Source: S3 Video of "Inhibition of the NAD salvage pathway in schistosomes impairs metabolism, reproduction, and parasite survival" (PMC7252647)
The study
The authors ask how parasitic Schistosoma worms maintain their supply of NAD, a co-enzyme needed for metabolism. They culture worms with FK866, a drug that inhibits NAMPT (the enzyme that turns nicotinamide into NMN in the NAD salvage pathway), with or without added NAD precursors, and follow worm movement, egg laying and survival.

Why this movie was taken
It is one of four matching videos (vehicle, FK866, FK866 + Trp, FK866 + NMN). It shows adult female Schistosoma mansoni after 7 days in 250 nM FK866 plus 2 mM tryptophan (Trp), a precursor for the separate de novo route of NAD synthesis. There were 4–5 worms in one well; medium and additives were refreshed every 48 h. It is a single view with no fluorescent marker, filmed with an iPhone 7 attached to an inverted light microscope (10x magnification). There is no scale bar or clock; the frame interval is not stated.

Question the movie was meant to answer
How do the worms look, and do they move, after a week in FK866 with tryptophan added?

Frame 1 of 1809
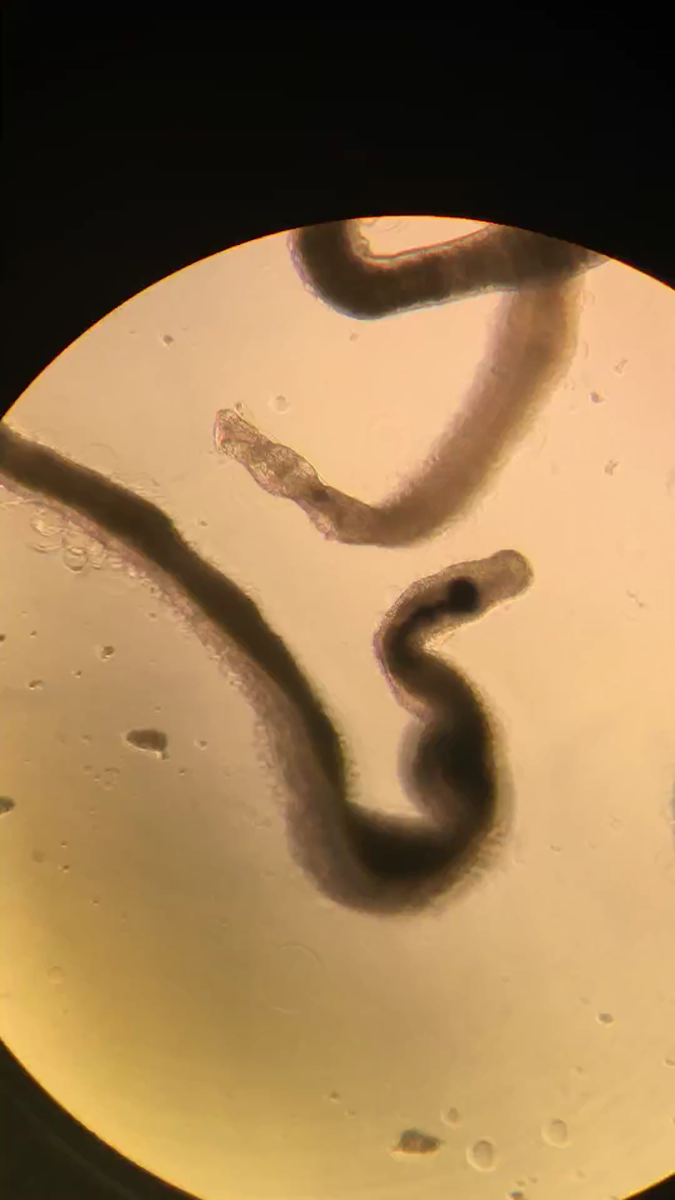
Adult female schistosomes are muscular, blood-feeding flatworms. Their body wall is a living syncytial tegument over muscle layers, and inside lie a blind-ended gut and, along much of the body, yolk-producing vitelline tissue. Nerve-driven muscle bends and stretches the body, and that work needs ATP. Glycolysis, on which adult worms rely heavily, stalls without NAD⁺, while NAD-consuming enzymes keep draining the pool. FK866 blocks recycling of nicotinamide through NAMPT, so the test here is whether tryptophan can refill the pool by the de novo route, which works only if the worm has the enzymes to convert it.

After a week, the worms still hold their overall body form. In the central worm, dark gut contents, probably haemozoin from earlier blood meals, run along the body and end in a dense ball short of a rounded, paler tip, which fits the blind caecum near the tail. The worm above ends in a narrow, wrinkled, translucent tip, possibly its head. The flanks look ragged, and clear vesicles lie beside one worm, which may mean tegument blebbing, though defocus also roughens these edges. The bends could be active contraction or a fixed posture; a single frame cannot show whether the worms are moving or alive.

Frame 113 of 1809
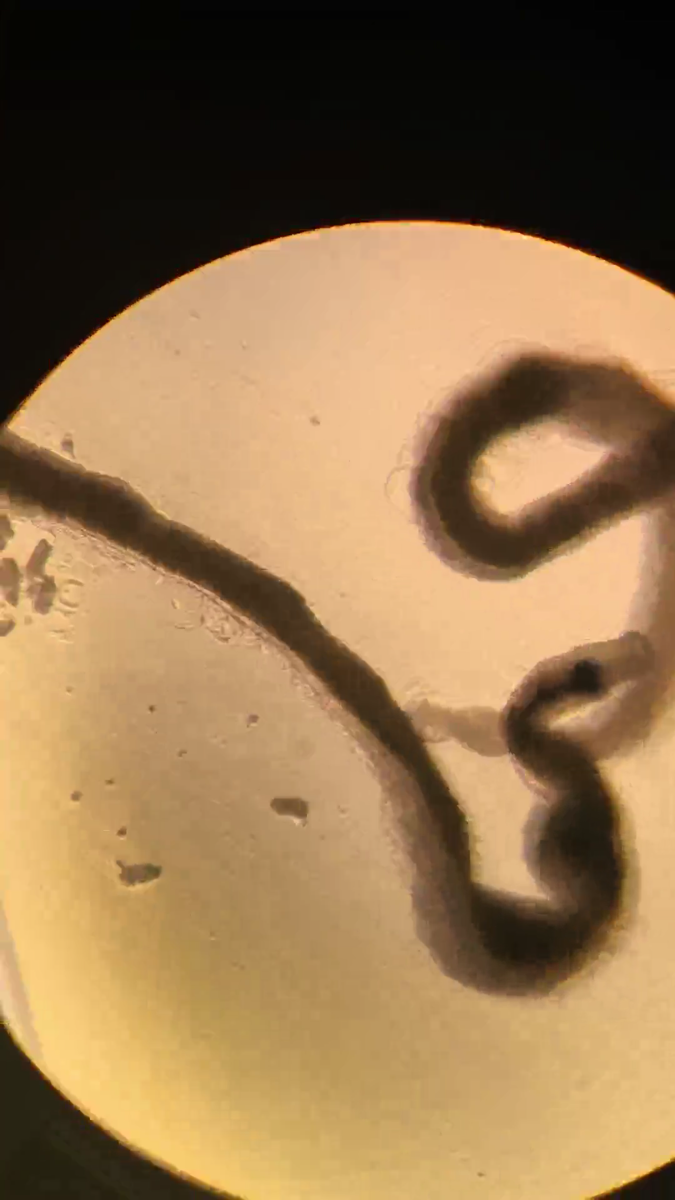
Neither worm shows a clear muscle contraction in this interval, and the only real displacement looks passive. For the first third, both hold their posture. The upper worm then drifts toward the central worm, while the central worm and nearby debris stay put, so the worm itself is moving. Its dark loop, pale trunk and narrow tip shift and turn together with little change in curvature, and its tip slides past the other's tail at a different depth. Active contraction would change the bends or the local width. A loosely floating body carried by medium flow fits better, although unseen body outside the field could be pulling it. The final shift of the whole scene is the operator moving the well.

The central worm keeps its kinked shape and its gut ball stays in place, so no peristalsis is evident. Paralysis is possible, but this is too brief to declare death. Clear vesicles and filmy outlines border the loop, which strengthens the case for tegument blebbing, though cause remains uncertain.

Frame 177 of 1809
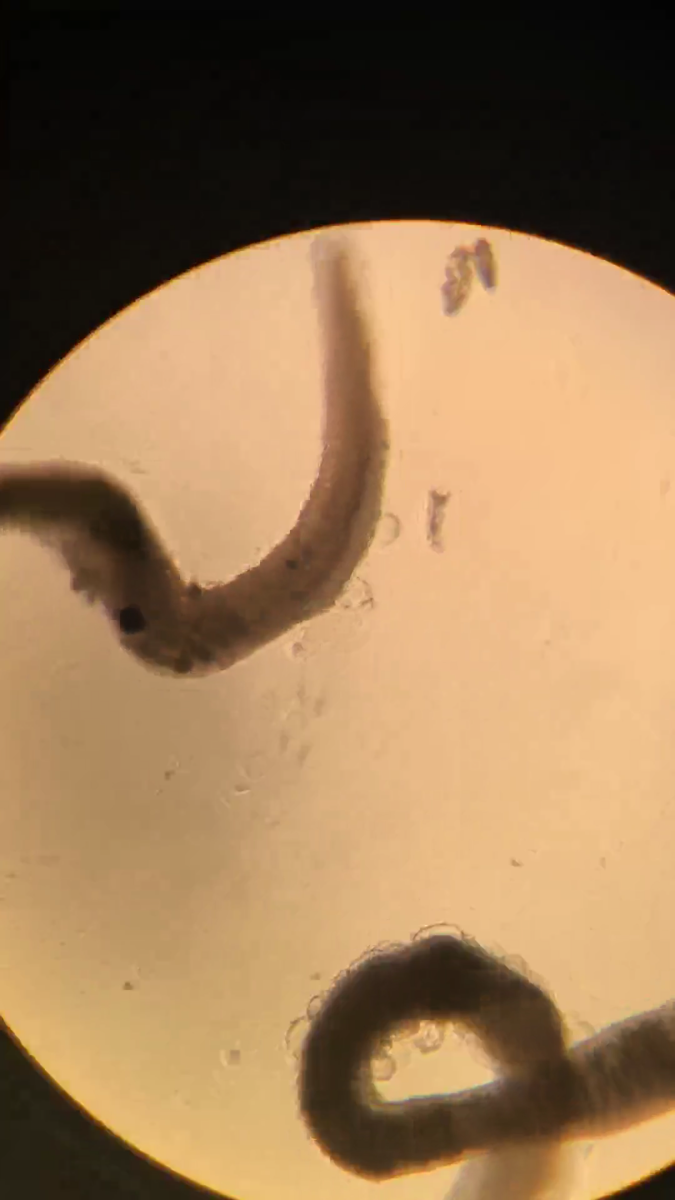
The worms still show no clear muscle contraction, as nearly all the displacement here comes from the well being moved. Along the central worm, the bend against the well wall, the knob on its flank and the dark spot farther forward keep their places on the body. The other worm's loop returns to view with much the same shape, so any movement is too weak or infrequent to register in this short interval.

Beside the wall, the central worm's bend borders a cluster of a dozen or more small ovals, each about half as long as the worm is wide. They are probably eggs, though no spine is resolved, so laying may have continued for part of the culture.

The trunk appears to continue into a paler stretch beyond a sharp bend. This fits the female body plan, with dense vitelline tissue and pigment-filled gut behind and a clearer, uterus-bearing front, though local tissue loss could also lighten it. Ragged material hangs from that bend, perhaps damaged tegument or adhering debris.

Sharper focus shows rounded, clear vesicles on both sides of the loop, strengthening the case for tegument blebbing. Failing ATP-dependent ion and membrane control could link surface damage to immobility.

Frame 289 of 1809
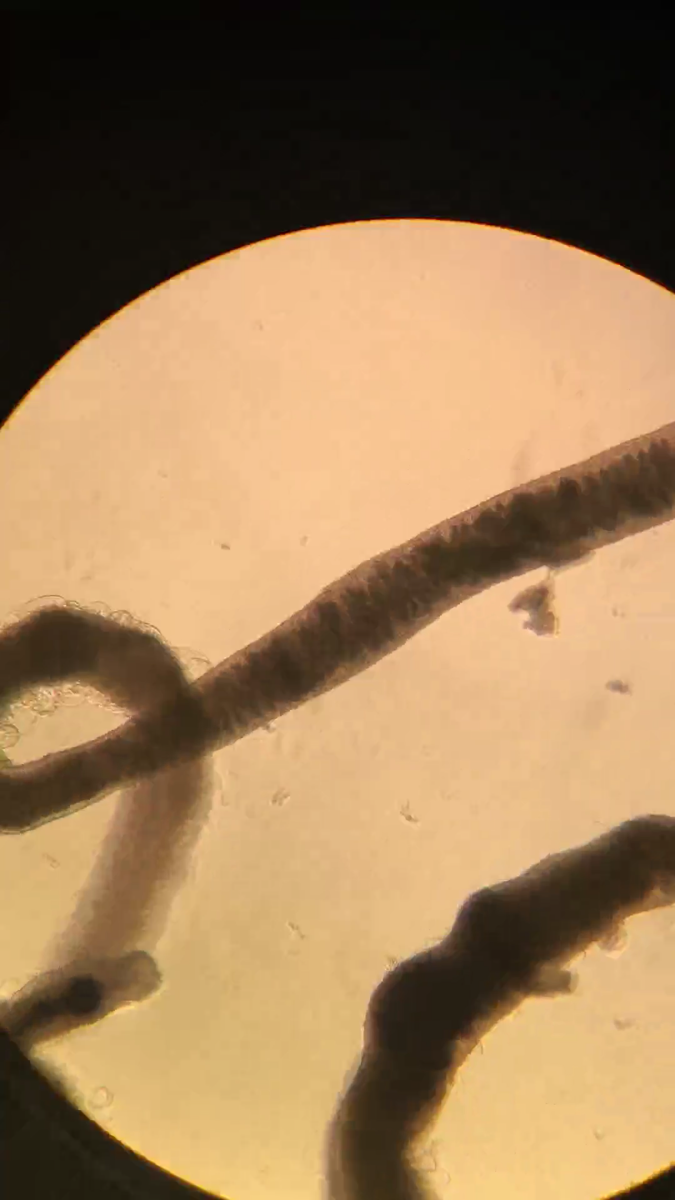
The worms still show no active movement; the well is being moved, and each body travels as a fixed shape. The looped worm keeps the same curvature, and the neighbouring tail keeps its gut ball and kinked coil. Another dark stretch, possibly a different worm, has two knobby swellings that stay at the same places along the body. A peristaltic wave would travel, so these look more like fixed contraction, local swelling or packed contents.

The looped worm's trunk has a dark, serrated core inside a paler rim, consistent with haemozoin-filled gut bordered by vitelline lobules. This internal layout persists, and the pigment does not visibly shift.

Blebs crowd the loop, whereas the straight trunk's edge is smoother, so surface damage seems patchy rather than uniform. Bending may stress a weakened tegument there. The peg-like fragment on the dark body could be shed tegument or stuck debris. Lasting stillness across several bodies fits paralysis from energy failure, though weak or rare movements would escape this pan.

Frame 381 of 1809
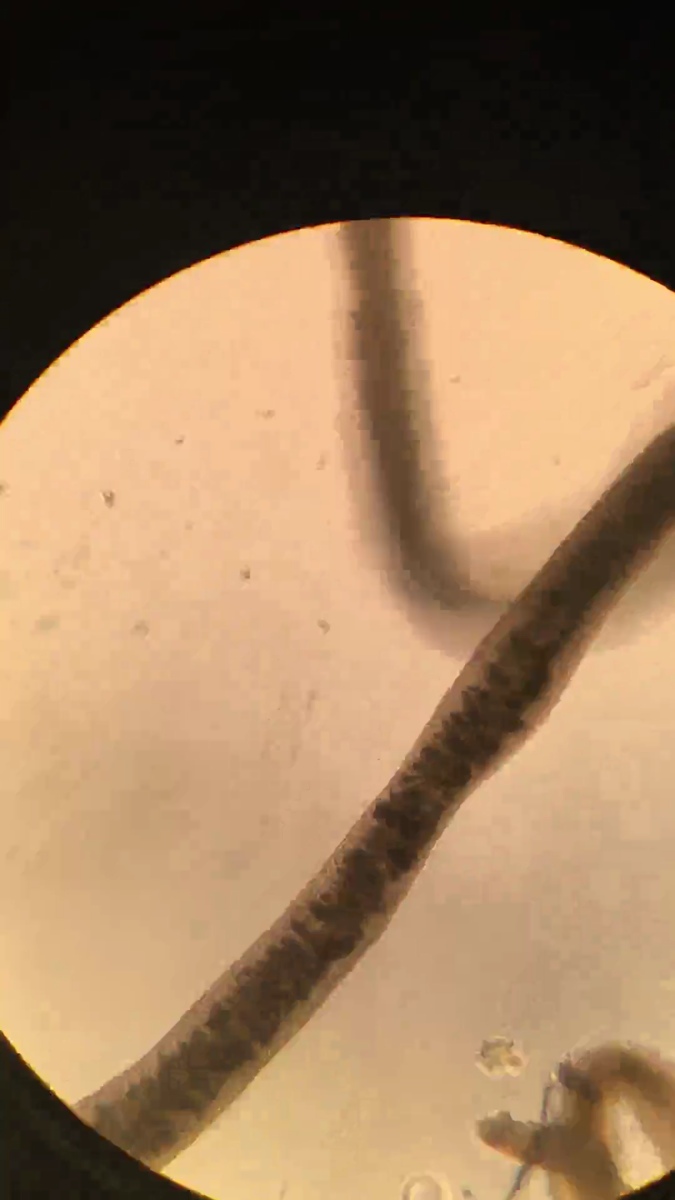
The worms still show no clear muscle contraction. As the well is moved, the straight trunk trails the loose debris by about a quarter of its own width, as a suspended body would, but its local waist keeps its place along the body, so the narrowing is not a travelling peristaltic wave. The knobby worm's swellings also keep their spacing, and it continues into a thinner, smoother stretch.

A newly visible, sharply bent body above the trunk lags further behind the debris. It lies at another depth, so it is probably suspended and trailing in the medium, but its blur means weak active bending cannot be excluded.

The trunk's dark core stays broken into serrated blocks within a pale rim, probably gut pigment indented by vitelline lobules, and its edge remains smooth. Tissue organisation therefore outlasts movement here, as expected if energy failure stops muscle before the body disintegrates. Nearby, a frayed stump with a thread and rounded vesicles may be damaged worm tissue or debris. No lateral-spined egg is recognisable in this stretch.

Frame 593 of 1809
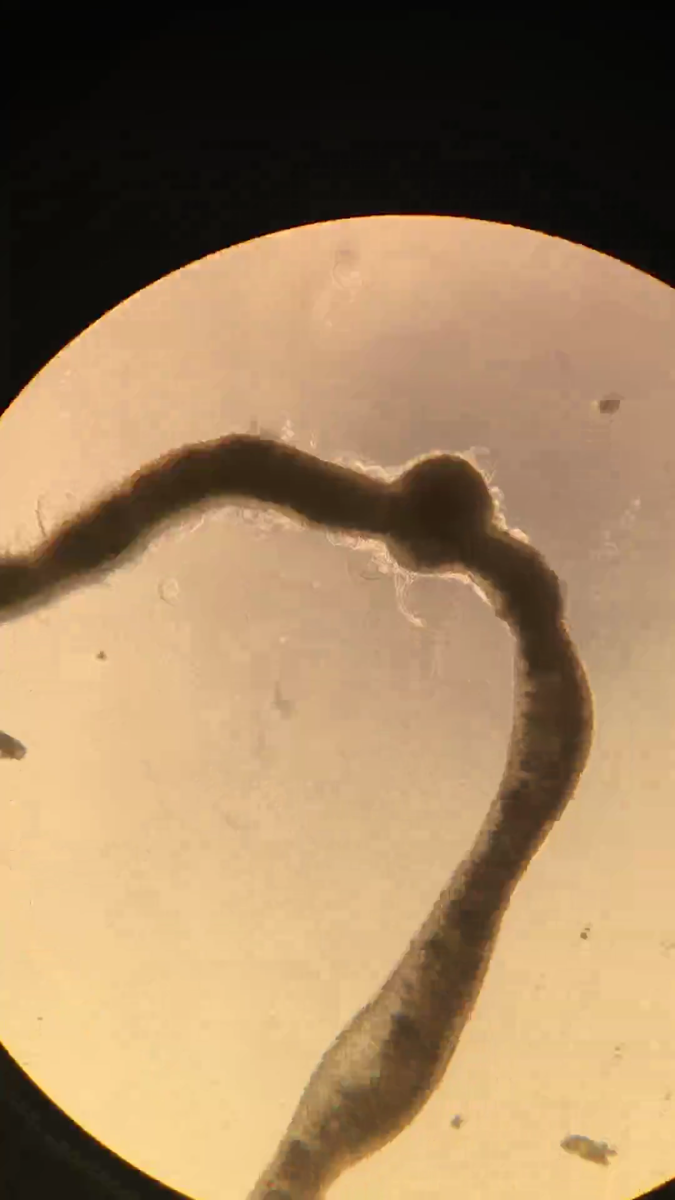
The worms still show no clear muscle contraction, and this dark worm mostly moves as a unit. Relative to loose debris, its bent stretch and rounded knob slowly shift by about a body width, while the limbs on either side keep their curvature and the knob keeps its place on the body. Passive turning in the medium fits better than bending, though a weak pull from elsewhere in the body is possible. Early on, the straight trunk seen before proves to round a tight hairpin, so the blurred, bent body above it is probably the same worm doubling back at another depth.

Following the dark worm corrects an earlier note: the frayed "stump" is its curled, narrower end, with a thread clinging to it.

Surface damage is regional. Clear vesicles and filmy strands crowd the opaque stretch and knob, then become sparse along the next limb. The strands travel with the worm, so they are probably still attached tegument. The knob could be local contraction or a tight fold. Farther along, a broader swelling has a pale patch with pigment mainly to one side, possibly fluid accumulation or lost vitelline tissue. Loss of ATP-dependent volume control could explain blebbing and swelling, but neither measures NAD.

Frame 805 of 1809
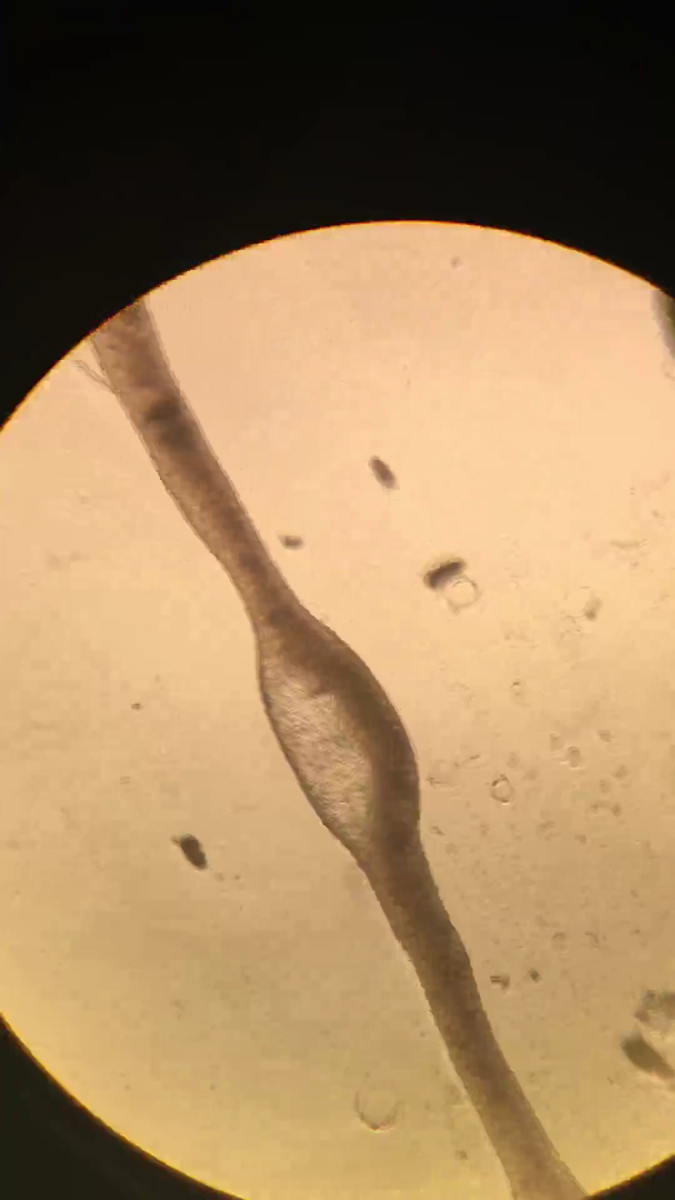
The worm flexes slightly and swings here, but with no clear contraction. A stretch first crosses a loose fibre, then lies clear of it, and the trunk keeps pivoting past debris that does not rotate. A shallow bend between two swellings also straightens. No waist travels and the pigment spots keep their spacing, so drag from moving medium on a limp body is the likelier cause; a weak muscle response remains possible.

Past the earlier pale-patched swelling, the worm has a second, larger one. Pale, finely striated material fills one side, the dark tissue, probably including gut, lies along the other, and the edge looks continuous, without heavy blebbing. Fluid build-up, tissue loss or local muscle slackening could do this, and failing ATP-dependent volume control could underlie it. A distended ovary is another guess, since the opaque, probably vitelline-rich stretch gives way here to a paler, more even body. The swelling keeps its shape, so it is not a passing peristaltic bulge.

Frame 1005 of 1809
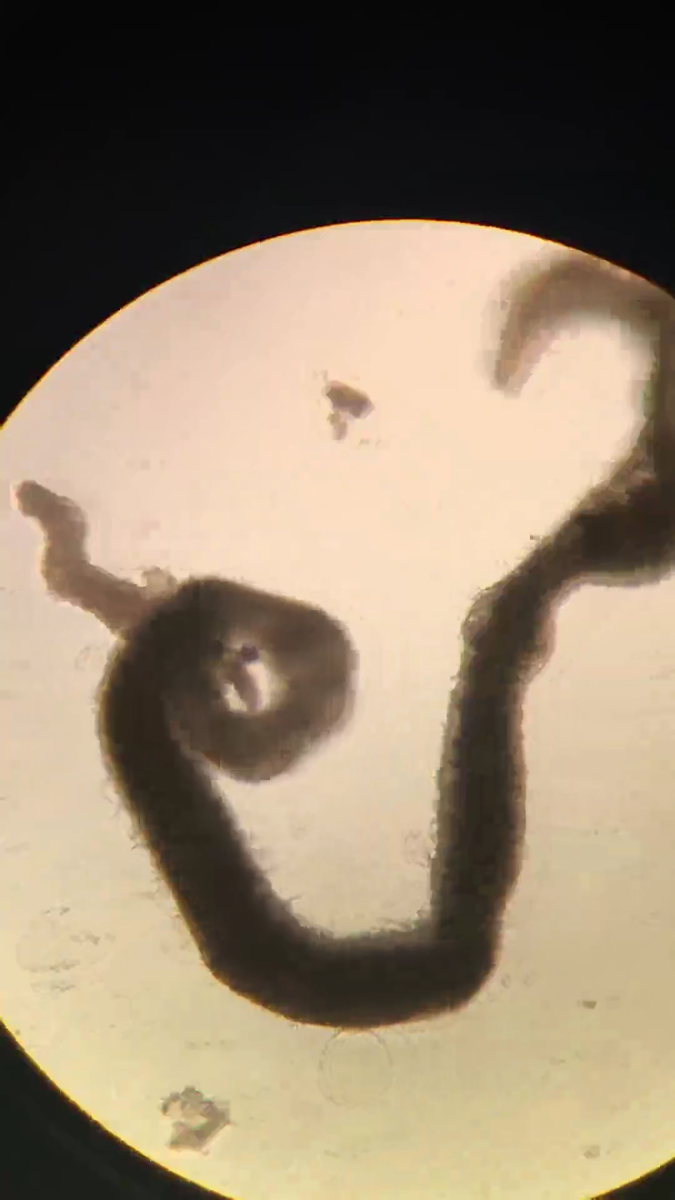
The pale worm keeps pivoting, and now it folds: its trunk turns by roughly 15° past debris that keeps its arrangement, while the stretch beyond a further swelling holds its direction, so the bend at that swelling deepens. The thin, clearer end reaches the well wall, so a limp body swinging about a caught end would explain this without muscle, although a weak local contraction could do the same. No constriction travels along the worm.

This swelling again has a pale pocket on one side and dark tissue on the other. A female has only one ovary, so the repeated pockets weaken the earlier ovary guess for the larger swelling and favour local fluid accumulation or tissue loss, with the cause unproven.

A dark, opaque worm then comes into view, tightly coiled, with a thin, wrinkled, paler end emerging beside the coil. Coil and broad bend hold their shape, suggesting fixed posture or sustained contraction. Its fringed flank may be damaged tegument, so worms or body regions have deteriorated differently.

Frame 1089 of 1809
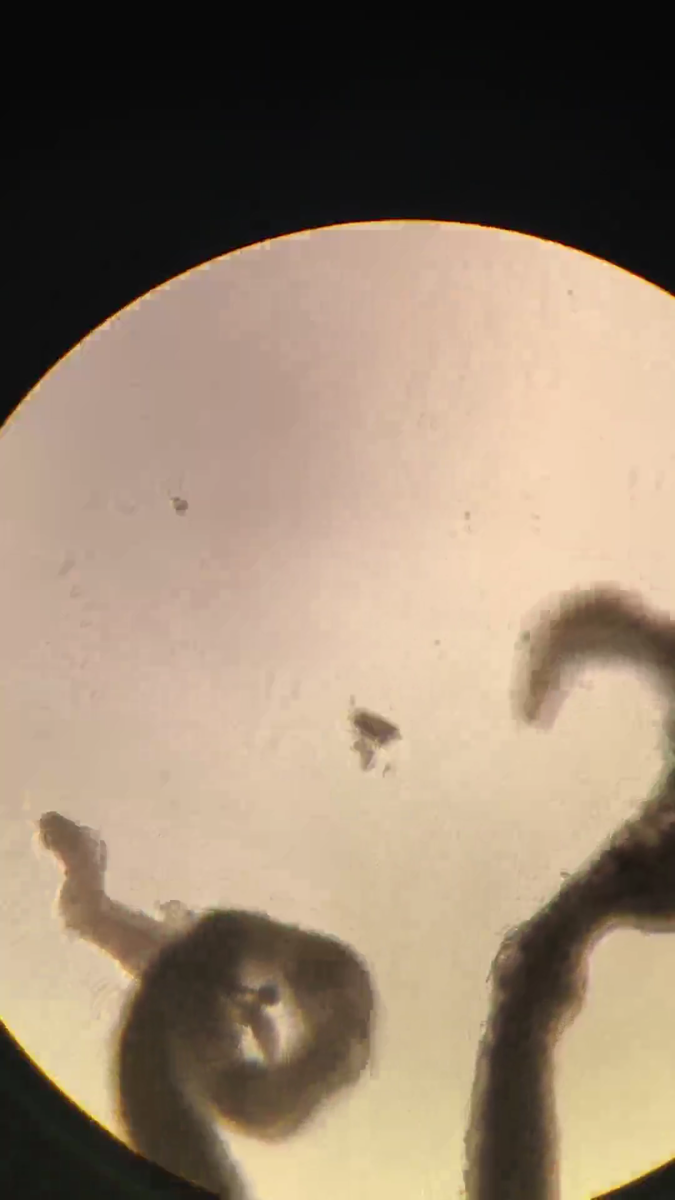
The coiled worm still shows no muscle activity, and this is the cleanest test so far: midway through, the well is nearly still, yet the coil, the U-shaped bend, the swelling and the hooked tip all hold their shape. Before and after that, the body moves together with nearby debris, so the displacement is operator movement. A schistosome with working nerves and muscle would normally be expected to flex or ripple, though rare twitches could still be missed.

Beyond a waist with a wrinkled edge, the opaque body swells into a dark bulb, then tapers to a paler, blurred hook. The swelling does not travel, so local distension or fixed contraction fits better than peristalsis.

Small vesicles fringe the inside of the bend and keep their places, probably as blebs still attached to the tegument. A much larger clear ring beside the outer bend could be another bleb, or a mark on the well. Together, posture and surface damage suggest paralysis with failing membrane control, but not NAD loss specifically.

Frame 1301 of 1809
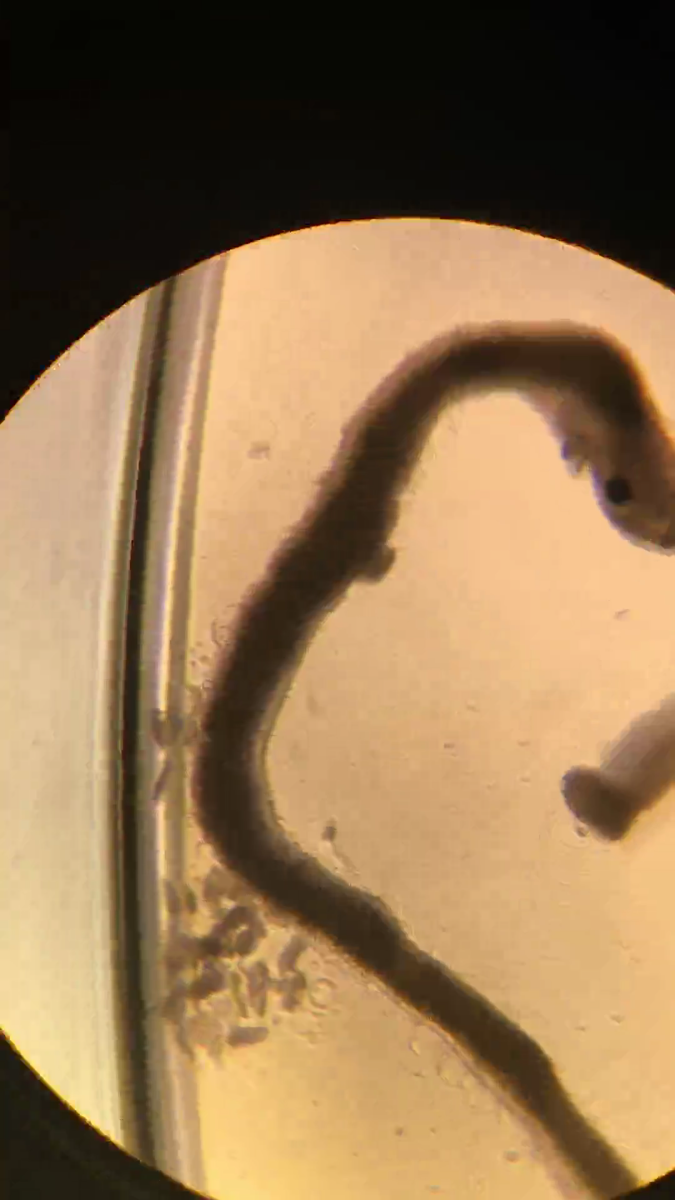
The long worm has come back into view in almost the posture it had more than 1,000 frames ago: its bend by the well wall, flank knob and dark spot near the ragged kink all persist. That long hold argues for lost motility far better than any short interval, though the worm was out of view for much of it.

The looped worm does move. Its loop has kept its shape since it was last seen but now lies closer to the long worm's front and is turned, so the whole body has shifted. Late on, while the well is nearly still, its pale end slides past stationary debris, and its hook becomes a short, dark stub. A limp body rolling and turning its tip toward the viewer fits, but active shortening is possible.

The small ovals clustered by the wall keep their arrangement, and other loose groups appear in the open well. They are probably eggs, judged by shape and size relative to the worms; no spine is resolved. If so, some laying preceded this paralysis, but when is unknown. Clear vesicles still border the loop, so blebbing persists.

